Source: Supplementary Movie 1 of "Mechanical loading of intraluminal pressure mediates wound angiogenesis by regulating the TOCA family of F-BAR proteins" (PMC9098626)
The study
The authors injure blood vessels in living zebrafish, film the repair, and test how mechanical forces from blood flow affect the behaviour of endothelial cells, the cells lining vessels. They also use a microfluidic model with human endothelial cells.

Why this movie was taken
It is part of the basic description of skin wounds. Scales were removed and the flank of an anaesthetised adult Tg(kdrl:EGFP) fish was wounded with fine forceps. EGFP (shown in white) marks endothelial cells; not all labelled skin vessels carry circulating red blood cells. Single panel, confocal, no drug or mutation. Stated period: 1.3 to 10.2 days after injury. Images were taken every 30 min in sessions of about 14-21 h, with 3-10 h rests in a tank between sessions, after which the fish was re-mounted. The printed clock (hr:min:sec:msec) runs from 0 to 108:30, about 30 min per frame, so it seems to leave out the rests; jumps may occur between sessions. Scale bar 50 µm. Flow directions are not labelled.

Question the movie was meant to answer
What do the blood vessels in and around a skin wound do over the days after injury?

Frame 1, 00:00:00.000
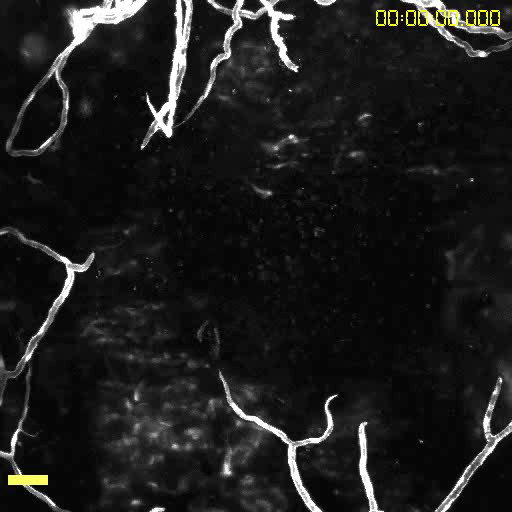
The endothelial cells seen here line the small vessels of adult zebrafish skin. Joined edge to edge, they form tubes that normally make a continuous network, feeding the tissue and carrying blood whose pressure and shear the cells can sense. Cutting such a tube turns a through-route into a stump: flow along it should stall while blood pressure may still load the upstream side. The experiment asks how the two kinds of stump, and the intact neighbours, rebuild a circuit.

At about 1.3 days after injury, the kdrl:EGFP-labelled network is interrupted by a wound bed roughly 300 µm across that holds almost no sharply labelled vessel. Several vessels around it end abruptly, consistent with severing, and their ends differ. Some are blunt, while others taper; one vessel at the upper margin narrows into a fine process pointing into the gap, which could be an early sprout or a collapsed, retracting remnant. A single frame cannot distinguish these. Vessels to the left still form connected branches or a loop, so they may retain a flow path, although EGFP reports endothelium, not perfusion. The faint patches within the bed are probably out-of-focus tissue, autofluorescence or endothelial fragments. Regrowth across the wound has yet to be shown.

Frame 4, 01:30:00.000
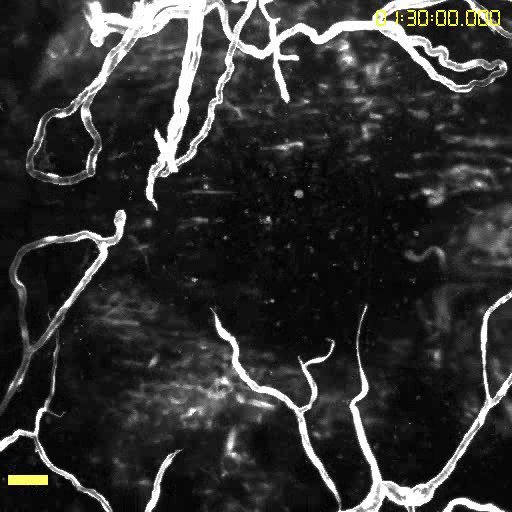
Several cut vessels have begun to regrow, and they are doing so unevenly. They barely changed over the first hour; nearly all the difference appears in one step with re-mounting, so it probably spans unfilmed hours and cannot be given a speed.

Measured against its neighbours, the single blunt stump below the wound has gained a slender process roughly 100 µm long, which looks like an angiogenic sprout. The vessel to its right has also lengthened, while the blunt stump at the upper margin is little changed. The stump left of the wound is slightly longer and ends in a rounded swelling. Blood pressure could distend such a blind upstream end, but flow direction is unknown.

The fine upper process now resembles a wider tube with paired walls, arguing against the retracting remnant I considered earlier. Its endothelial cells probably opened a lumen and may have joined the adjacent stump, though overlap in depth could mimic a junction. The wound centre remains unbridged.

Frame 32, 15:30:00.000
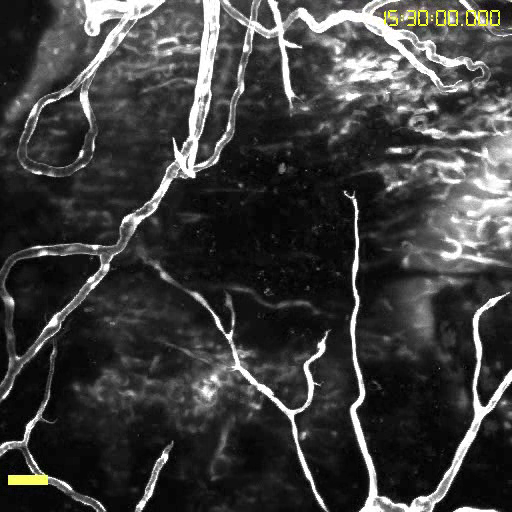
The endothelial cells have completed the first reconnection, and two other sprouts are invading the wound. The stump left of the wound met the opposing upper stump by 4:00, supplying nearly all of the roughly 45 µm bridge while its partner barely moved. That one-sided advance weakens my suggestion that its swelling marked a pressure-loaded, stalled end. The join later lost its small side processes and became a wider tube with paired walls, suggesting the cells opened a lumen across it; perfusion remains unproven.

The right-hand sprout below the wound advanced about 140 µm: slowly until 6:00, at up to about 20 µm/h between 8:30 and 11:00, then slowly again. Its intermittently forked tip probably reflects exploratory protrusions. Its neighbour was quicker in one burst: between 10:00 and 11:00 its tip gained a thin process about 60 µm long toward the repaired vessel. The far part of that process appeared first, at 10:30, so some of it may be a surviving endothelial remnant that the sprout joined. It then thickened, and the same sprout put out a short side fork; contact with the repaired vessel is unclear.

The upper blunt stump gained only fine tip projections. Cut vessels therefore differ in elongation, perhaps through pressure load, local growth cues or matrix; this movie cannot separate them.

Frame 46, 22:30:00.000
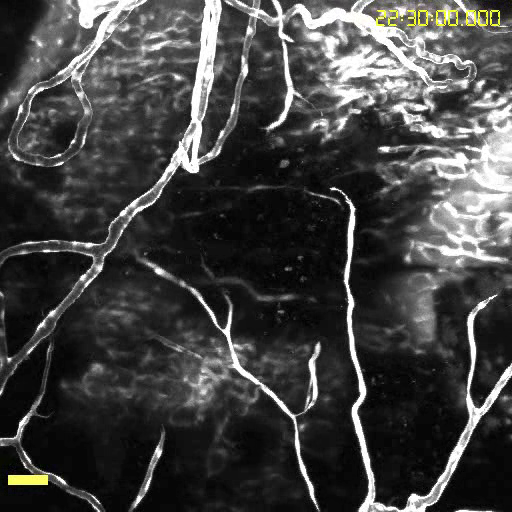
Two more vessel ends are now heading for connection, having changed direction rather than simply growing straight on, while one side branch is coming loose. The long right-hand sprout lost its forked tip and by 18:00 had bent toward the repaired vessel, with little further advance. A faint endothelial process crossing from the repaired side became clear near this tip only by 21:30, after the turn, and now lies alongside it. The two may be probing each other before joining, but neither fusion nor a lumen is shown. The process is dim, so it may be very thin or at another depth.

The upper blunt stump was delayed rather than inactive: it extended roughly 25 µm by 19:00, then its end swung toward the repaired vessel, leaving a fine side branch behind. Similar turns by separate sprouts suggest a shared guidance cue, or tissue that steers them.

The lower neighbour's right-hand branch changed most in form. Its tip process shortened, and a fine strand running back beside the stalk became a second limb, so the branch now looks doubled. Meanwhile its base thinned to a thread by 21:30-22:30, as if its cells were moving out of the link to the parent sprout. The neighbour's other branch has thickened but still appears to stop short of the repaired vessel, which is straighter and smoother, consistent with a maturing tube.

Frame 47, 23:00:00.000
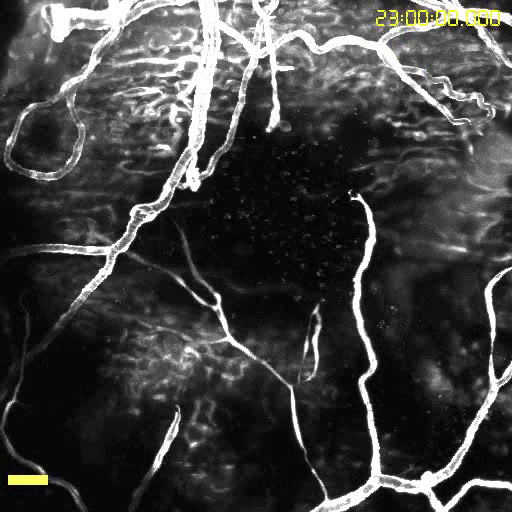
The endothelial network is being both extended and trimmed, and the two ends I described as heading for connection have not joined. This step coincides with re-mounting, so it probably covers unfilmed hours, and altered tilt distorts lengths.

The lower neighbour's branch now reaches the repaired vessel through a very thin process, apparently meeting it near an existing side junction. Its short fork also runs on as a longer branch, and a new side process links it to a faint segment that had looked isolated. This sprout may therefore be joining surviving or separately grown endothelial pieces, though a lumen at the new contact is not evident.

The upper blunt stump has lost its bent end and fine side branch and now ends in a thicker tip. This suggests retraction, weakening my shared-guidance idea. The long right-hand sprout again has a small forked tip, while the process beside it is no longer clear; it may have withdrawn or left focus.

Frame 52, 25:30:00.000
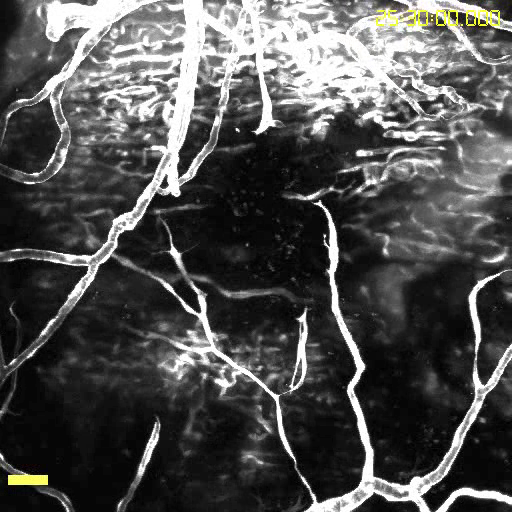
The endothelial cells are mostly probing and consolidating contacts rather than elongating. The long right-hand sprout hardly extended: its tip met a faint cross-running process by about 24:00, and the two still touch or overlap. As that process sharpened, it could be followed into fine vessels on its right. This favours lost focus over withdrawal at 23:00, and makes my earlier idea that it came from the repaired side less likely. The tip may be meeting a deeper vessel, but fusion is unproven.

The lower sprout's thin link to the repaired vessel has persisted and looks thicker, supporting a real contact, while its other branch has put out filopodia-like spikes since 24:00. The paired-walled segment beside it now also appears attached at its lower end. The upper blunt stump has splayed into a spiky end without advancing much.

The fine parallel vessels, probably underlying muscle capillaries, brightened together where they already existed, so this more likely reflects tissue settling in depth than new growth.

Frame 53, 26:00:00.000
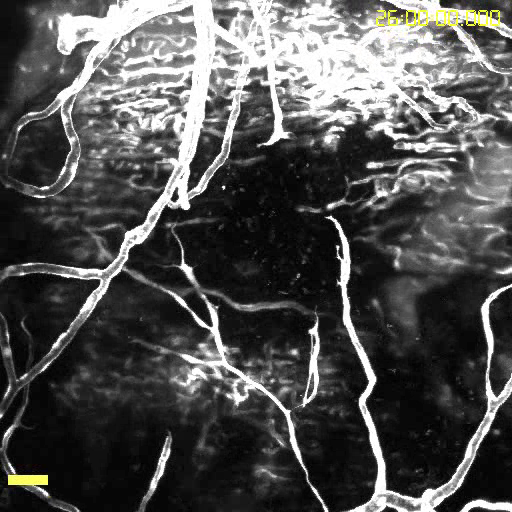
The endothelial cells made only small, exploratory moves this half hour, and no new circuit has closed. Nearly all the apparent displacement is the whole field drifting together, so the repaired vessel, its branches and the long right-hand sprout have kept their lengths and relative positions. That sprout's tip still lies beside the faint cross-running process without clearly joining it.

What did change is at the tips. The upper blunt stump remains splayed, with one side spike perhaps 5-10 µm longer but no forward advance. On the lower sprout's free branch, one side spike has become more distinct while the opposite one has faded, the turnover expected of filopodia sampling tissue. The paired-walled segment now has a fine spike reaching up to the end of a dimmer neighbouring vessel, which may be a first contact or overlap in depth. In other sprouting vessels, such probing often precedes either connection or withdrawal; here the outcome is still open.

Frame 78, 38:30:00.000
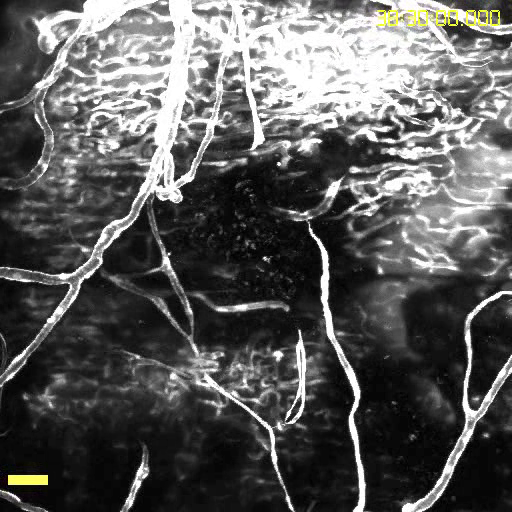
The endothelial cells now turn some exploratory contacts into tubes while other contacts fail. The lower sprout's spiky free branch grew about 30 µm to reach the repaired vessel just below its rounded knot by 28:00, roughly 100 µm along the vessel from where the sister branch meets it. Over the next ten hours it widened into a paired-walled tube, suggesting a lumen opened across the join. One side spike became a thin cross-link to the sister branch by about 29:00, so the sprout may now have alternative flow paths; perfusion is unproven.

The cross-running vessel to the right was active too. By 31:00-32:00 it had sent a thin, forked process toward the upper wound margin, which it withdrew by about 35:00; over the same hours the vessel itself widened. The long sprout lost its side projections and stopped elongating. A fine link between the two appears by 36:30 and persists, making fusion more likely, though the sprout's tip is still much narrower than that vessel.

The possible contact above the paired-walled segment did not last: a gap now separates it from the neighbour's blunt end, and its lower attachment is barely visible. The upper stump has lost its spikes without advancing, so its probing found no lasting partner.

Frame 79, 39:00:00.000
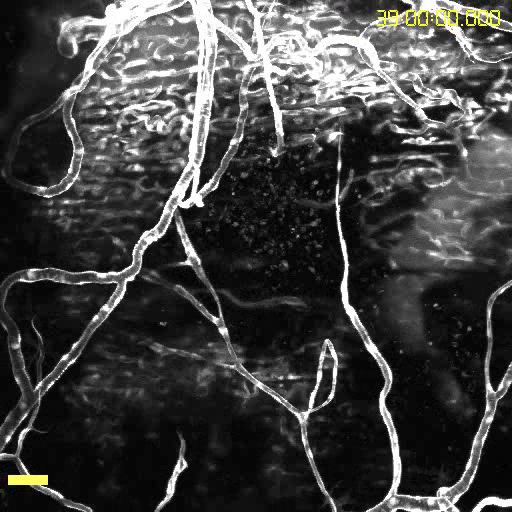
The long right-hand sprout has resumed elongating instead of ending on the cross-running vessel. The fish was re-mounted here, so an unknown number of hours separates the frames and no speed follows. The sprout's endothelial cells now pass that dim vessel and taper to a fine tip roughly 85 µm beyond it, near small vessels at the upper wound margin. The earlier link was therefore probably overlap in depth or a brief contact, not the fusion I favoured.

The lower sprout is being remodelled. Its paired-walled segment now resolves as a hairpin loop whose two limbs join the sprout's bend, so those "walls" were separate thin vessels. The branch meeting the repaired vessel higher up is wider. Its sister and the cross-link between them dim toward the repaired vessel, but both can still be traced across, so greater depth is a likelier reading than pruning. The lower sprout therefore still appears to have two routes to the repaired vessel.

The upper stump has a newly forked tip but little net advance.

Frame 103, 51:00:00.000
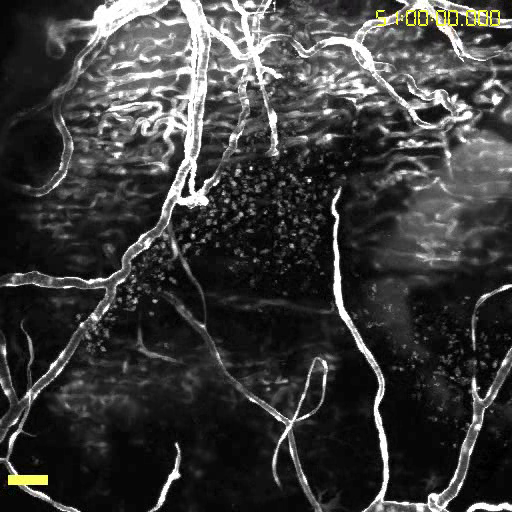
The endothelial cells are mainly withdrawing and rerouting. The long right-hand sprout never joined the upper-margin vessels: its fine tip faded, and the sprout shortened by roughly 60 µm after allowing for drift, mostly between 41:00 and 47:00, then nearly stopped with a sturdier end. A leading extension without a stable partner, and probably without flow, may have been pulled back by its own cells.

The lower sprout instead grew a new branch from its hairpin's base by 41:00, reaching about 80 µm, away from the wound. Its lower side branch has detached, leaving an isolated hooked segment, consistent with pruning. The upper branch to the repaired vessel has narrowed and dimmed along its lower part while its sister remains robust, so the sister is becoming the favoured route.

Small rounded specks, perhaps autofluorescent skin or immune cells, multiply through the bed and onto the repaired vessel. Thickening tissue could dim vessels beneath, so some apparent narrowing may be depth.

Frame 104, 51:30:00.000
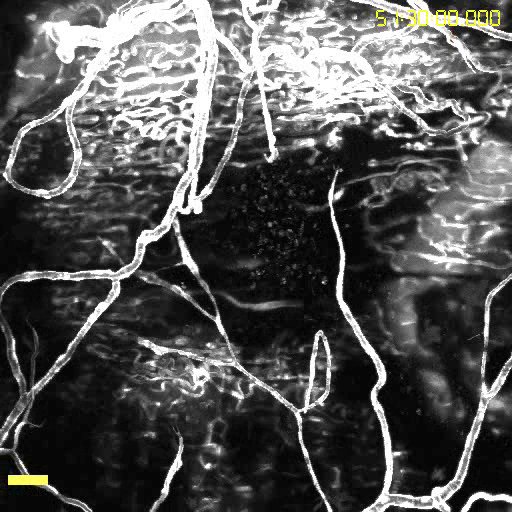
The endothelial network looks younger here than at 51:00, so this session was probably filmed earlier and placed out of order in the movie. The 80 µm branch from the hairpin's base is gone, the hooked segment is again continuous with the lower sprout, the narrowed upper branch is wide again, the cross-link spans to its sister, and rounded specks are few. Each of these matches 38:30 and 39:00 rather than 51:00, and no one process of regrowth, retraction and clearance is likely to restore them all together. The withdrawal and rerouting seen at 51:00 are therefore probably not reversed.

Read as a stage between 38:30 and 39:00, the frame shows how the long sprout got past the cross-running vessel. Its tip now lies only about 35 µm beyond that vessel, still short of the upper wound margin. The bright short segment beside the sprout belongs to the cross-running vessel, which passes it without drawing the sprout into a junction. That supports a passing contact or overlap in depth rather than fusion.

The doubled segment of the lower sprout, closed up at 38:30, has opened into a clear hairpin attached at the sprout's bend. Both branches still reach the repaired vessel, so no route has yet been selected at this stage.

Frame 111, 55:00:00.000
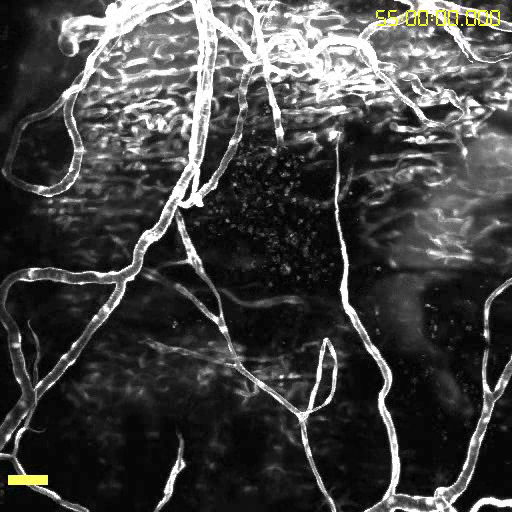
The long sprout's endothelial cells advance to the small vessels at the upper wound margin, without a proven join. By 55:00 the whole network, down to the sprout's tip, the hairpin and the scattered specks, is almost the same picture as 39:00. These hours therefore lead directly into 39:00: this is the advance that produced the long tip seen then, and it came before, not after, the withdrawal recorded between 41:00 and 47:00.

The tip first drew back slightly by 52:00, then forked and extended, fastest between 53:00 and 54:00, before nearly stopping. It gained roughly 35-45 µm after allowing for drift and now tapers beside a bright vessel fragment. The cross-running vessel beside it faded without any junction forming. One fork was lost as the tip advanced, suggesting that the cells committed to one direction, though the footage from 41:00 shows that this extension was not stable.

The connected vessels to the left, including the loop and the repaired vessel, look wider from about 53:00, with darker lumens between their walls, and are similarly wide at 39:00. Shared dilation or greater filling is plausible, but reduced brightness and changed depth also make lumens easier to see. The long sprout's lower stalk shows paired walls too, so a lumen may extend into this still blind vessel.

The upper blunt stump lost its hooked tip by 54:00 without clear elongation. The lower sprout's circuit persists.

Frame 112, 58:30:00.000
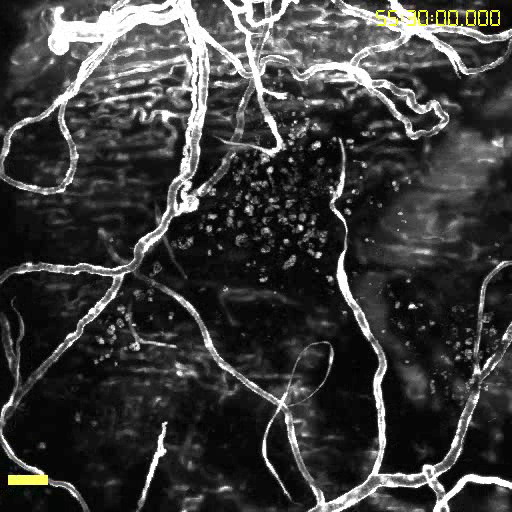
The lower sprout's endothelial cells appear to have settled on one through-route and abandoned its competitor. The printed clock reads 55:30, but the state last filmed before it is that at 51:00, and re-mounting hides unfilmed hours, so no speed follows. The branch that stayed robust at 51:00 is now a smooth, paired-walled tube running to the repaired vessel, while the narrowing upper branch has broken away, leaving a faint tapering remnant. In zebrafish embryos a branch being pruned likewise thins before it detaches, and flow differences between neighbours help complete the loss (PMC3795766); flow is unmeasured here. The hooked segment remains detached. The hairpin has thinned, and the branch from its base has lengthened beside the parent vessel until its fine tip nearly reaches the parent's root.

The long sprout has regained roughly 60 µm, about what it lost between 39:00 and 51:00. It is kinked and still blind-ended, with paired walls along its lower stalk. At the upper right margin, the loop's thin link is now a wider tube with paired walls, suggesting lumen opening. The upper stump has sent a roughly 70-80 µm process toward the vessel on its left, without proven joining. The rounded cells, perhaps epidermal or immune, are larger than before and crowd the bed.

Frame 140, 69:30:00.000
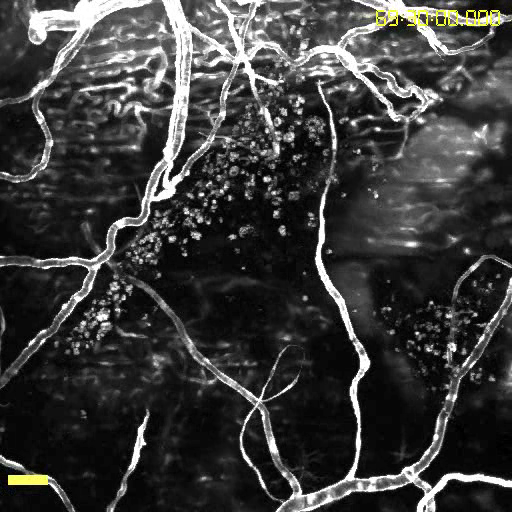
The endothelial cells are consolidating one corner of the network while the long sprout slowly resumes its advance. Beside the repaired vessel, the rounded knot loosened, mostly between 60:00 and 65:00, and a now clearly visible vessel from above runs smoothly into it. This suggests that the cells simplified a tangled join into a more direct route, though perfusion is unproven and the vessel's early sharpening may be depth. Just below, the repaired vessel became more winding, perhaps through lengthening or pull from healing tissue.

The lower sprout's through-route persists. The branch from the hairpin's base met the root of the parent vessel by 58:00, making a second, much thinner loop beside it. The hairpin broke at its apex by about 62:00, first on its right limb, and has faded there, consistent with pruning.

The long sprout straightened its kink and gained roughly 45 µm allowing for drift, mainly after 62:30, but remains blind-ended. Its base narrowed meanwhile from about 8 to 4-5 µm, so a vessel with no proven outlet was thinning at its root while its tip advanced; low flow is a possible cause. The upper stump's process failed to become a lasting tube. Rounded cells, still unidentified, gathered into a band along the repaired vessel and obscure the stump.

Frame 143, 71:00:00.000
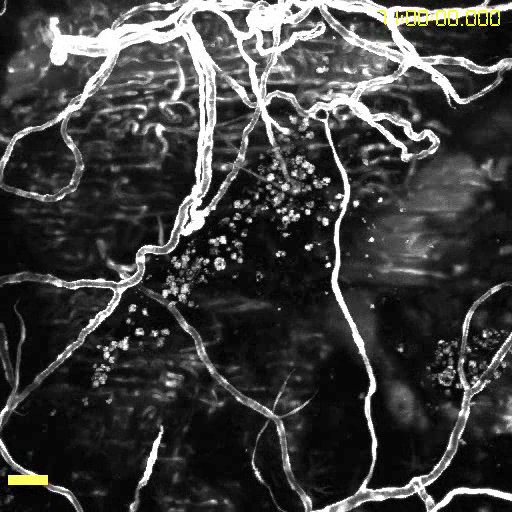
The long sprout's endothelial cells now appear to have completed the second connection across the wound. At 69:30 its tapered tip ended roughly 40 µm short of the upper-margin vessel; after re-mounting, which probably hides unfilmed hours, it runs into that vessel and stays attached through 71:00. Its far end is no longer finely tapered, and a small ring marks the join, perhaps because a forked tip made two contacts. This persistence favours fusion more than the earlier passing contacts did, but the sprout lacks clearly paired walls, so an open, perfused lumen is unproven.

The hairpin has lost its apex, leaving two fine blind limbs, which strengthens the pruning reading, while the lower sprout's through-route persists. The rounded knot beside the repaired vessel is conspicuous again, so my claim of a simplified join at 69:30 was probably partly a viewing-angle effect. The rounded cells are sparser. After re-mounting, the vessels hardly changed.

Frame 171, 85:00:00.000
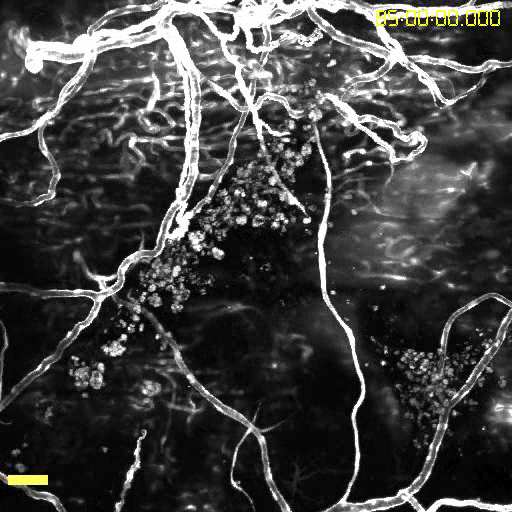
The upper stump's endothelial cells have turned from the vessel on their left toward the long vessel on their right. Until about 76:30 the stump's end was hooked, with a faint process leading left; by 80:30 it had straightened, and by 85:00 its fine tip had advanced roughly 30 µm, still short of contact. The leftward process probably withdrew, though rounded cells obscure it.

The second connection is now less certain. From about 78:00 rounded cells cover the join at the upper margin, where the vessel line looks interrupted and the long vessel's end dims, so either masking or real disconnection is possible.

The hairpin's blind limbs have shortened by about half, supporting pruning, while the lower sprout's through-route persists.

Rounded cells gather further during these hours, in the band along the repaired vessel and in a second patch at the lower right. They have been increasing since the first days, sometimes thinning after a re-mounting and sometimes not, so neither a shed superficial skin cell nor a wound infiltrate can be excluded.

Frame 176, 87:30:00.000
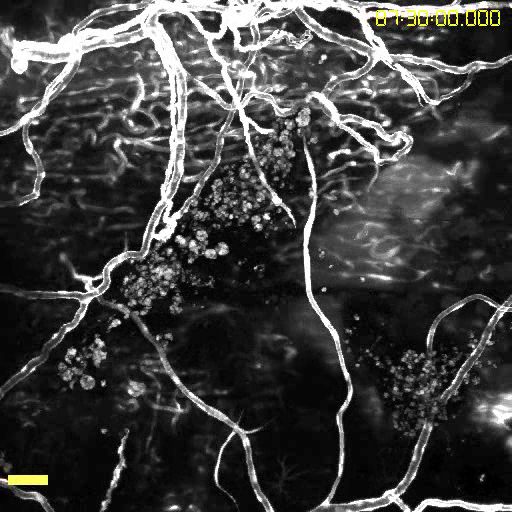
The upper stump's endothelial cells are still extending, but the tip is not yet closing on the long vessel. After allowing for drift, the fine tip gained only about 10-15 µm, mostly by 86:00, then nearly stopped. It remains roughly 15 µm from the long vessel, running partly alongside it rather than straight into it. The stalk behind looks brighter and more continuous, ending in a swelling before the slender tip. More endothelium may be following the leading cell, or overlying rounded cells may simply have shifted.

The second connection remains unresolved. Beneath the rounded cells, the long vessel's upper end is faint and tapered, with a short gap to the upper-margin vessel. At the lower right, a second patch of rounded cells dims a vessel that clearly continues on both sides, so masking is a real alternative to disconnection.

The lower sprout's junction with the repaired vessel is clearer, supporting a lasting through-route. The hairpin remnants are little changed.

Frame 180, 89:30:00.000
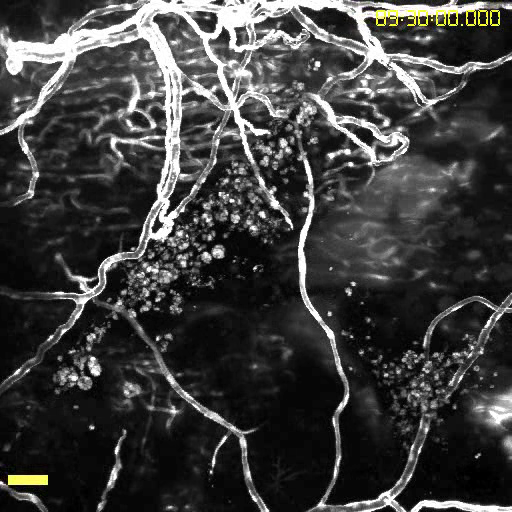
The endothelial cells abruptly lost much of one side branch, while the sprouts in the wound barely moved. The fine branch leaving the lower sprout near the hairpin's base kept its course until 88:30, though its far part had become very thin. By 89:00 roughly its outer 50 µm had broken into separate beads scattered along its former path, and by 89:30 most beads were gone, leaving a blunt, beaded stump. Beads lying in place argue for fragmentation of the endothelial tube, perhaps by cell death, rather than simple recoil or withdrawal into the parent. The loss is faster than any sprout growth measured here, and the parent vessel beside it stays sharp, which makes lost focus less likely. One of the hairpin's two spikes has also faded.

The upper stump's tip has not advanced and still stops short of the long vessel. Its slender end looks somewhat thicker, which fits endothelium filling in behind the leading cell.

The long vessel's dim upper end can now be traced farther beneath rounded cells, close to the upper-margin vessel. This favours masking over disconnection, although the join itself remains hidden. The rounded cells have spread into a more continuous band.

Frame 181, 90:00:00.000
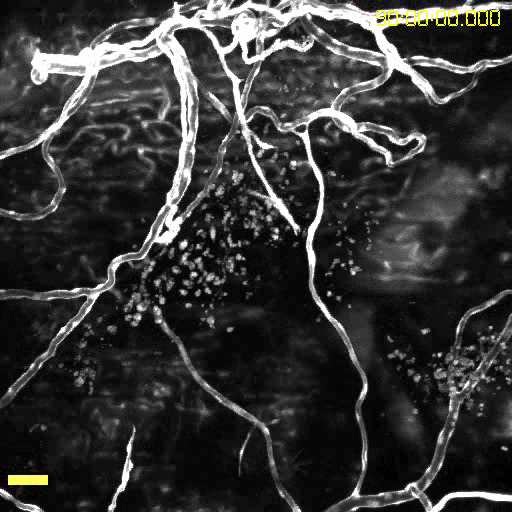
The endothelial cells have kept the second connection across the wound, so the interruption I read at 78:00 was masking by overlying rounded cells. With those cells thinned after re-mounting, the long vessel again joins the upper-margin vessel at a distinct junction, and that vessel runs unbroken through it with paired walls. The lower-right vessel also emerges continuous. The join has now lasted about 19 clock hours plus rests, which favours a stable fusion, though perfusion is unproven. The step probably hides unfilmed hours, so no speed follows.

The upper stump still stops roughly 10-15 µm short of the long vessel. It also carries a fine leftward spike, so its left-leaning process may have been hidden rather than fully withdrawn, as I suggested at 85:00.

The pruned side branch has not regrown; its beaded end now tapers smoothly, and the hairpin remnant is a shorter stub. The lower sprout's link to the repaired vessel is faint beneath rounded cells, but deep capillaries dimmed too, so disconnection cannot be inferred.

